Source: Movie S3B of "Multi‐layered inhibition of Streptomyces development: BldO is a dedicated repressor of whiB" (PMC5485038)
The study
The authors delete or express developmental genes in the filamentous, spore-forming bacterium Streptomyces venezuelae and follow growth and cell division by live imaging. One gene is bldO, which encodes a putative transcription factor.

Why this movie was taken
It is a comparison for films of the wild type and the bldO deletion mutant. The strain is the bldO deletion mutant with a single copy of bldO, under its own promoter, put back at another chromosomal site. It carries FtsZ-YPet (yellow), a fluorescent fusion of the division protein that forms Z rings. Scattered rings mark vegetative cross-walls; ladders of closely spaced rings mark sporulation septa. Spores were loaded into a microfluidic plate with flowing nutrient broth at 30°C. Single panel, widefield YFP channel only, 100x objective. Images every 1 h for the first 8 h, then every 20 min; the clock (h:min, bottom left) runs from 01:00 to 20:40. No scale bar.

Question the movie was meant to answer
When, where and in what pattern does FtsZ-YPet appear as this strain grows, and how much of the biomass is involved?

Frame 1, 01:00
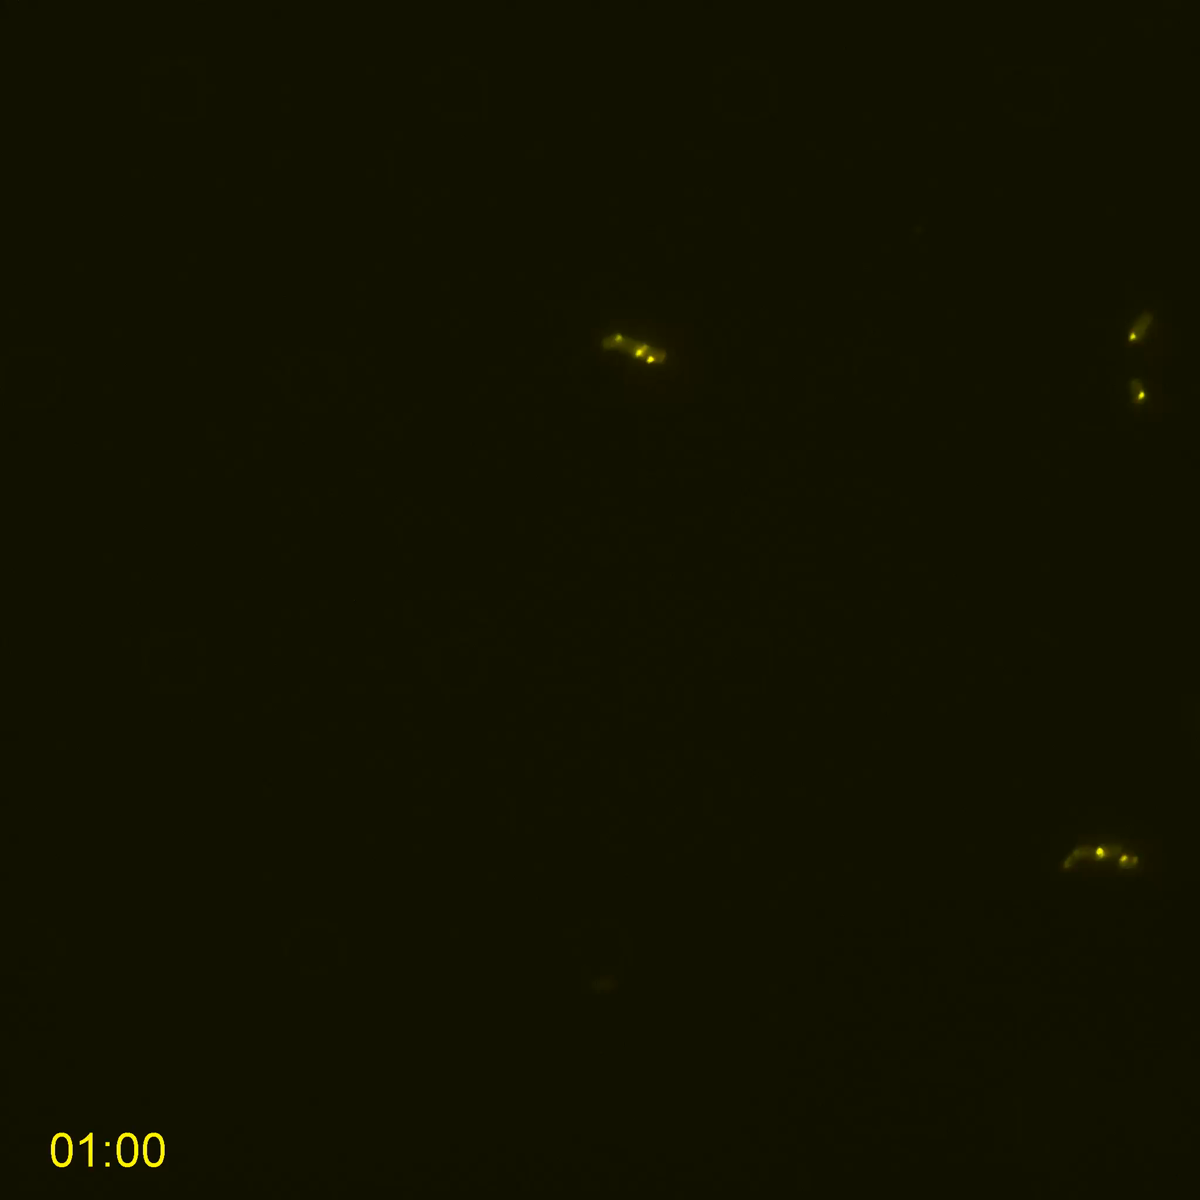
Streptomyces venezuelae grows from a spore into a branched, multigenomic mycelium by extending its hyphal tips. In other work on this genus, FtsZ, a tubulin-like GTPase, assembles in two ways. Occasional single rings build cross-walls that compartmentalise vegetative hyphae without separating them. Later, upregulated FtsZ forms ladders of rings in sporogenic hyphae, where the septa cut each filament into spores (PMC7968930). Bld regulators help to time this switch. This strain has its bldO deletion complemented by one copy at another site, so the film tests whether that copy restores the normal timing, placement and extent of division. FtsZ-YPet reports the division protein itself; hyphae with little of it may go unseen.

At 1 h the system has not yet germinated. Two single spores each hold weak, diffuse FtsZ-YPet with one bright focus near a pole. Two longer objects carry several foci; the paired transmitted-light film (Movie S3A) shows that these are short chains of touching spores without germ tubes. A fifth object is barely detectable. The foci may be FtsZ inherited from sporulation, early assemblies, or autofluorescent spore material; a single frame cannot distinguish them. There is no mycelium or ladder yet.

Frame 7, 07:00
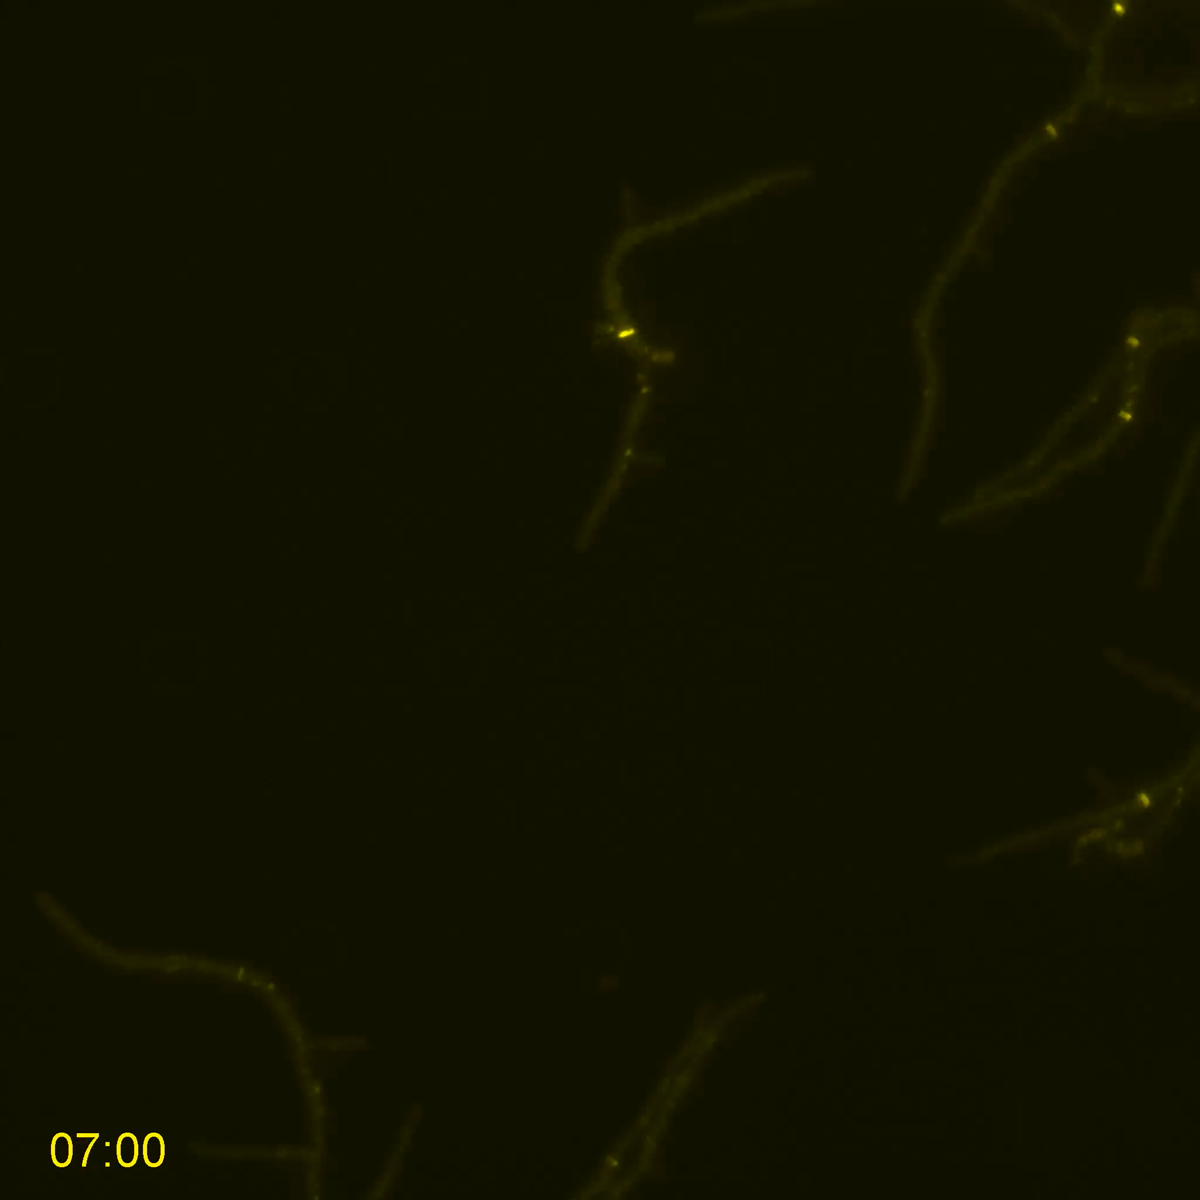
The spores have germinated and become young, branching vegetative hyphae, with FtsZ now building isolated cross-walls. The original foci weakened by 3 h, while the spores only swelled; dilution alone is therefore a poor explanation, and inherited assemblies probably came apart or were degraded, though bleaching may contribute.

Germination is uneven. One single spore at the right has a germ tube by 4 h and its neighbour by 5 h. In the central spore chain, one spore extends a tube by 5 h, a second tube follows by 6 h, and both then lengthen quickly and branch. The bent chain at the lower right has not germinated by 7 h, although hyphae from outside the field now grow over it. The acceleration elsewhere fits polar growth, in which each new branch adds a growing tip.

By 7 h FtsZ-YPet forms a bright transverse bar where the first germ tube leaves the central spore, similar bars near the two right-hand spores, and a few single bars or foci in older hyphal segments, well behind the tips. Most filaments hold only dim, diffuse protein, and no ladders are present. The complemented strain is therefore still dividing vegetatively.

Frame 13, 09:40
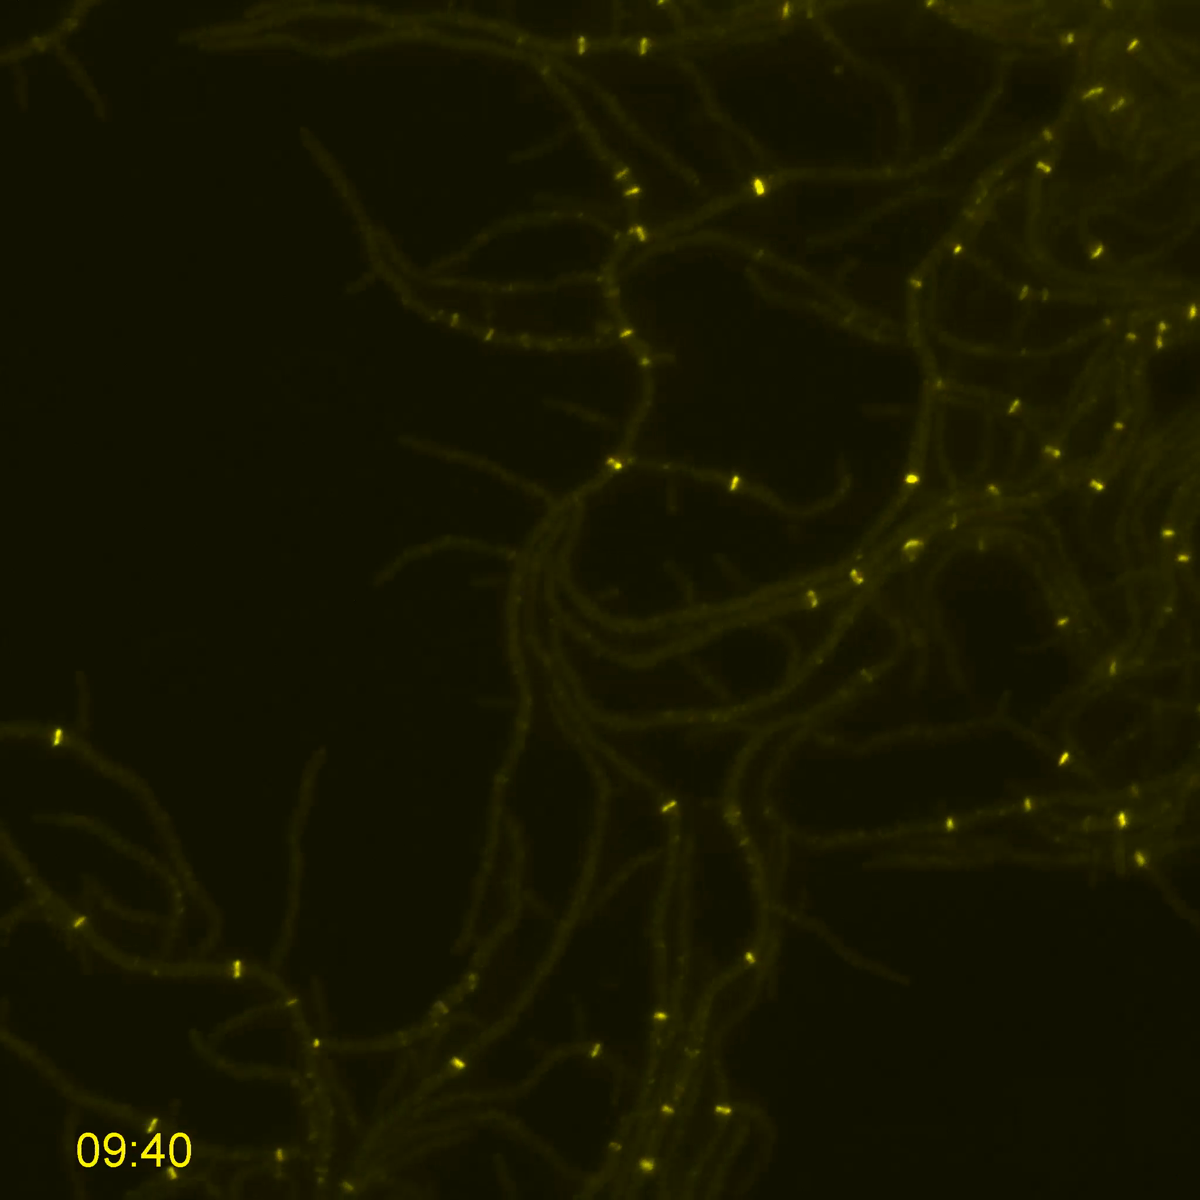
The mycelium is in rapid vegetative growth, and cross-wall formation is spreading with it. Extending tips and many new side branches have turned separate germlings into an overlapping network. Hyphae that meet often run alongside one another, and those at the lower right line up along a straight chamber wall seen in the paired transmitted-light film, so contact probably guides them.

FtsZ-YPet rings have risen from about ten to several dozen, now in lateral branches as well as older trunks, while growing tips remain dim. Most rings are solitary and far apart, so more sites reflect more hyphal length rather than a switch to sporulation. The occasional close pairs are not ladders.

A cross-wall ring often condenses from a broader start. In one trunk, two neighbouring bars at 8:00 become a single bright band by 8:40, which dims by 9:40; in a side branch, loose foci at 9:00 become one bright ring by 9:20. FtsZ probably gathers into one ring and is then partly released as the cross-wall finishes, though the wall itself is unlabelled. Release is often slow: the ring at the central spore has stayed in place since 7:00. So far, the complemented strain shows no premature sporulation septation.

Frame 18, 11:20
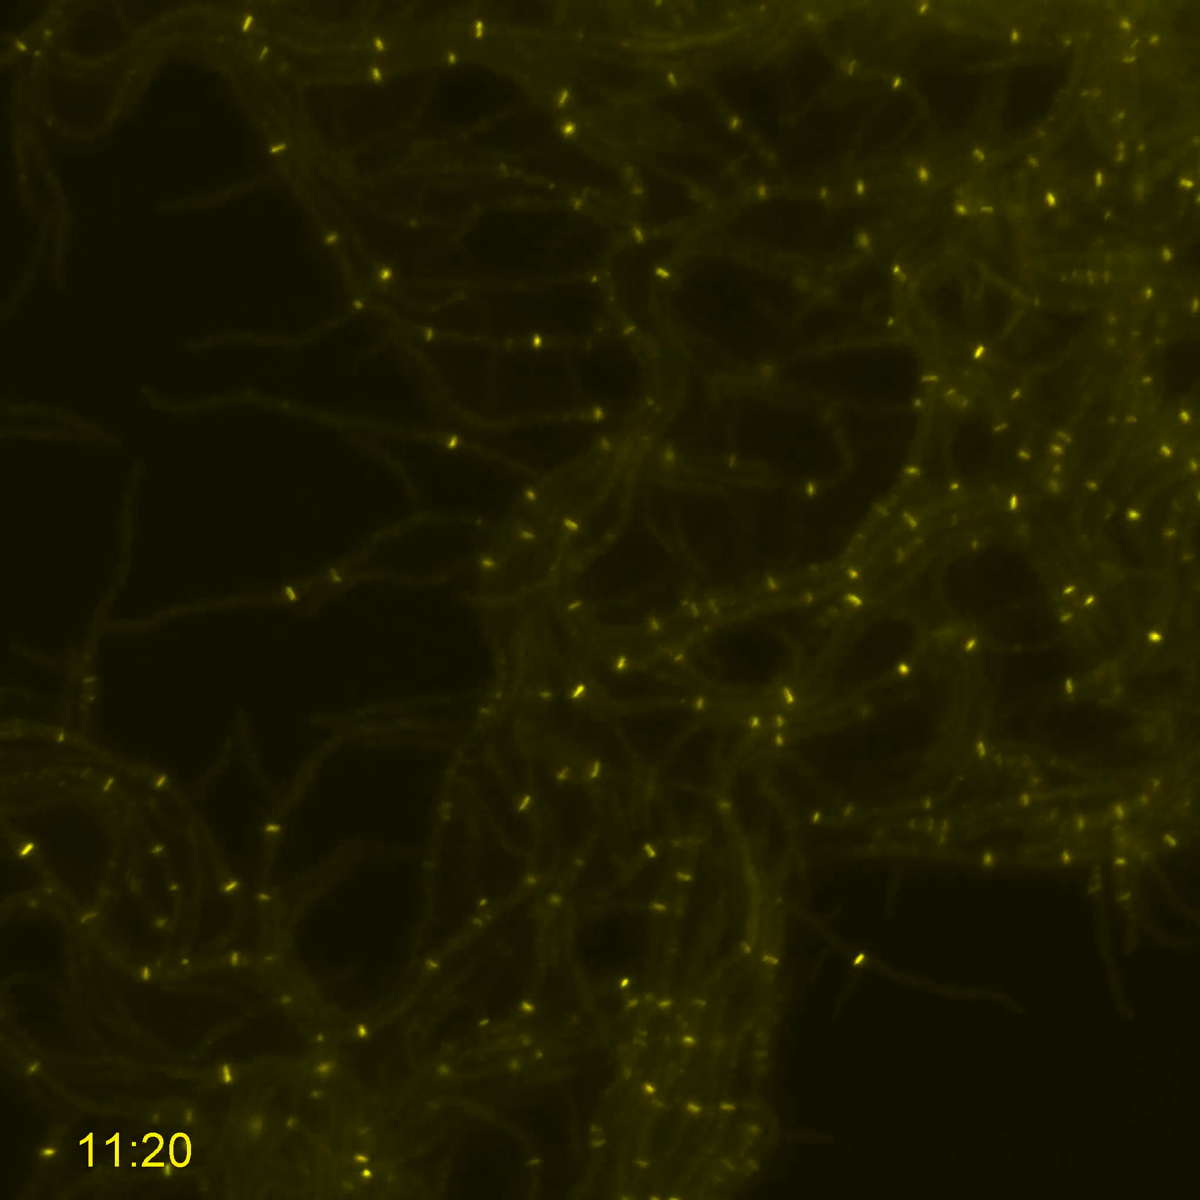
The complemented strain is still growing vegetatively, and cross-wall assembly has increased with the mass of hyphae. Extending tips and new branches have turned the network into a dense mat, while FtsZ-YPet structures have risen from several dozen to well over a hundred. Most remain solitary bars; crowding in the bundles largely reflects rings in neighbouring, overlapping hyphae. Pioneer hyphae at the colony edge stay dim, with a few rings behind their tips.

One curled central hypha shows the turnover: its bright ring at 10:00 dims over the next 20-40 min, a second forms closer to the tip by 10:40, brightens at 11:00 and weakens by 11:20. FtsZ probably leaves a finishing cross-wall and assembles at a new site, though the first ring remains as a faint bar.

Short rows of faint, closely spaced bars or dots now appear in three places: the curled hyphae at the left, the edge of the lower bundle, and the dense mat, where about five bars line up. They could be the first sporogenic hyphae. They could also be cross-wall sites before condensation, because elsewhere in this interval two or three faint bars merge into one ring within 20 min. Any switch is still confined to a tiny fraction of the biomass.

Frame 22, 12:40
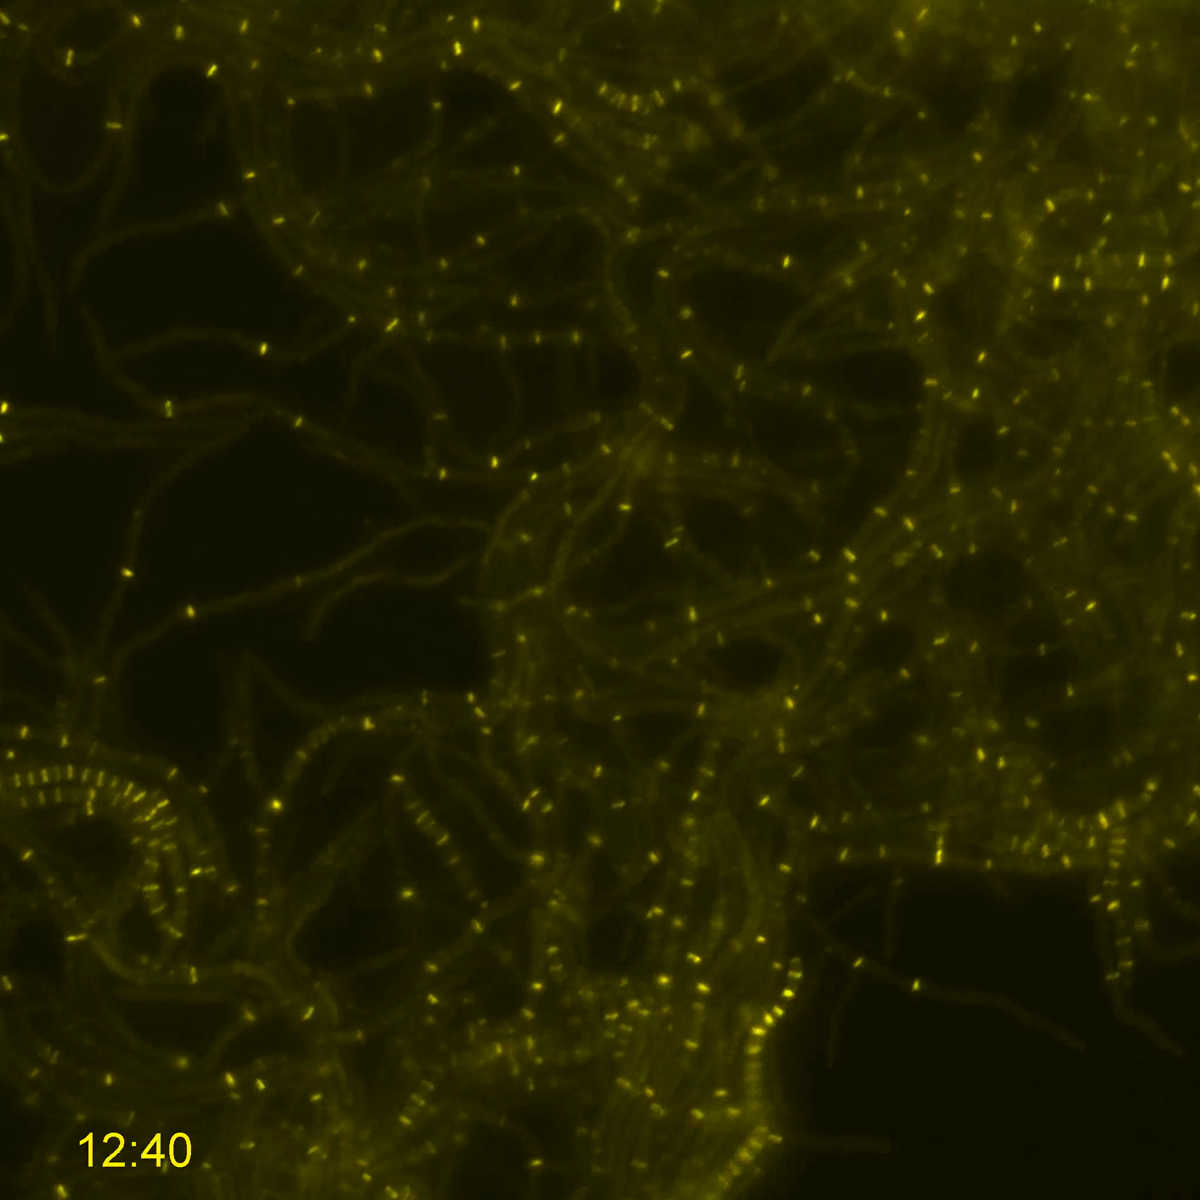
The complemented strain has now begun sporulation septation, but only in scattered hyphae. Along the curled hyphae at the left and the edge of the lower bundle, the faint rows of FtsZ-YPet seen at 11:20 gain distinct bars at 11:40, become regular ladders by 12:00 and brighten through 12:40. Many rings strengthen together along a filament, unlike the isolated cross-wall rings that came and went. A thin central hypha shows the build-up: one or two bars at 12:00 become a short row by 12:20 and a longer one by 12:40.

In other *Streptomyces* work, WhiA and WhiB together activate *ftsZ* (PMC4850268) and SsgB is proposed to recruit FtsZ to future septation sites (PMC7968930); that programme is probably switching on here, hypha by hypha. Ladders occupy a small minority of the biomass. Elsewhere rings stay solitary, and pioneer tips keep extending, so growth and sporulation coexist. The rings precede any spores visible here. The five-bar row in the dense mat behaved differently: one bright ring stands in its place by 11:40, so it was probably a cross-wall site condensing, not an early ladder.

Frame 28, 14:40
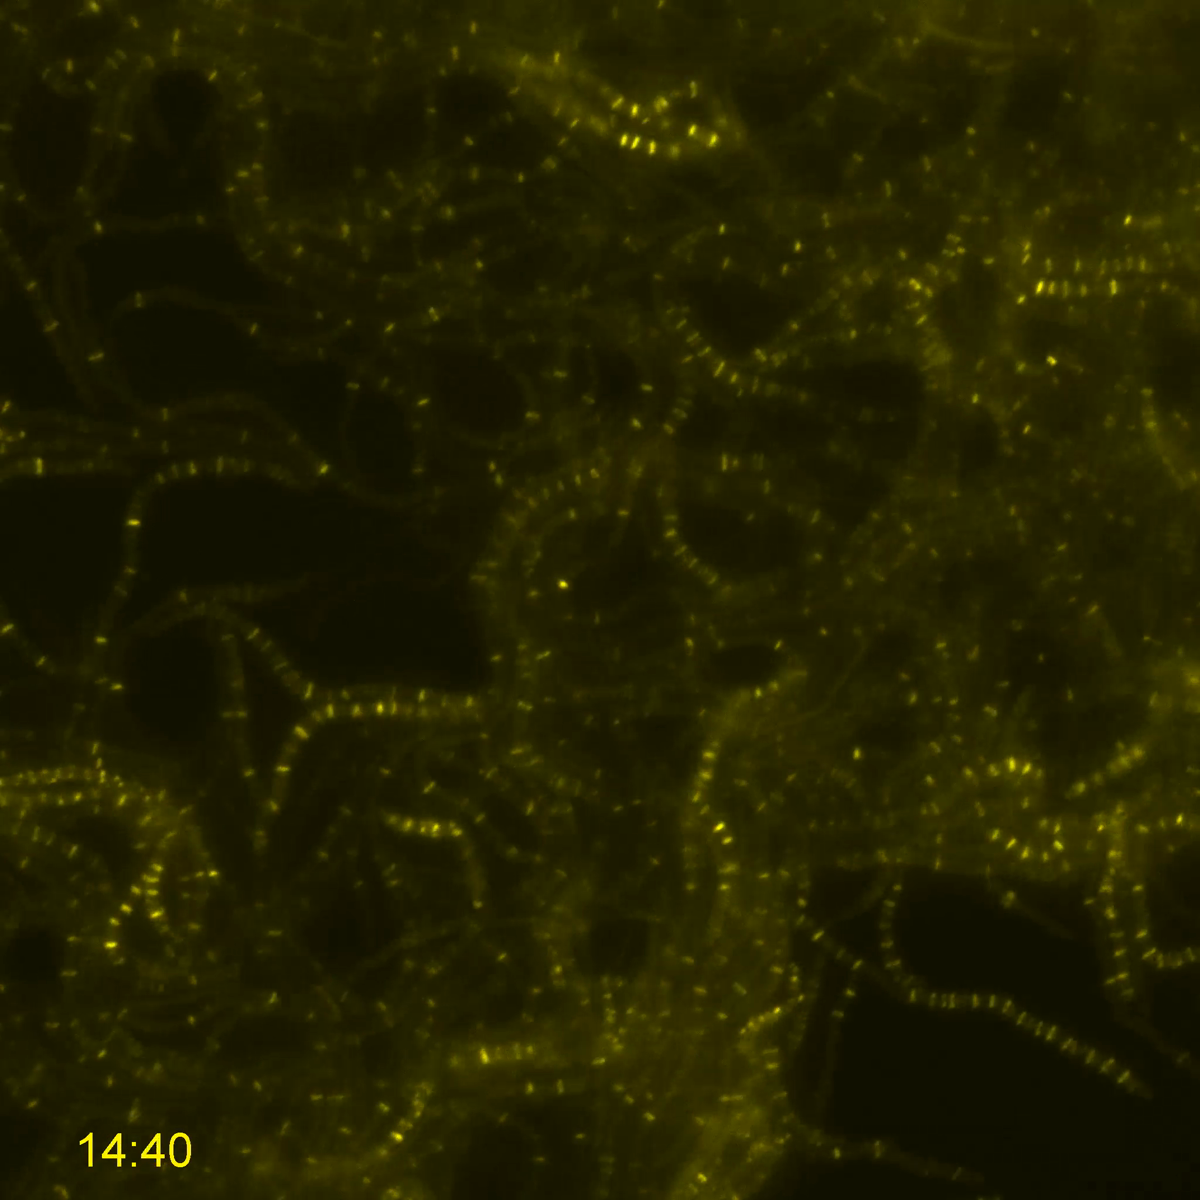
Sporulation septation is now spreading through the complemented strain in staggered waves, hypha by hypha, and the first sporogenic hypha is already coming apart. The ladder edging the lower bundle is still a smooth row at 14:00 but buckles into a zigzag by 14:20, when the paired transmitted-light film shows the tube broken into angled pieces. Its septa have therefore probably divided it, about two hours after the ladder became clear. The ladders in the curled hyphae at the left brighten until about 13:20-13:40, then fade unevenly by 14:40, probably as FtsZ-YPet is released.

Meanwhile, the arched hypha beside the curled ones fills with rings from 13:00, and new ladders appear across the centre and upper mycelium. A pioneer hypha in the lower-right gap, nearly ringless at 12:40, carries a ladder almost to its tip by 14:40. Its tip kept advancing nearly as fast as before 12:40, so rings assembled while the hypha was still growing. The ladder covers its outer part and the side hypha that has grown to meet it; the basal part keeps only solitary rings.

Bright solitary rings have become scarcer, as expected if vegetative cross-wall formation is declining. Ladders now occupy a larger share of the biomass, but many hyphae still lack clear ones.

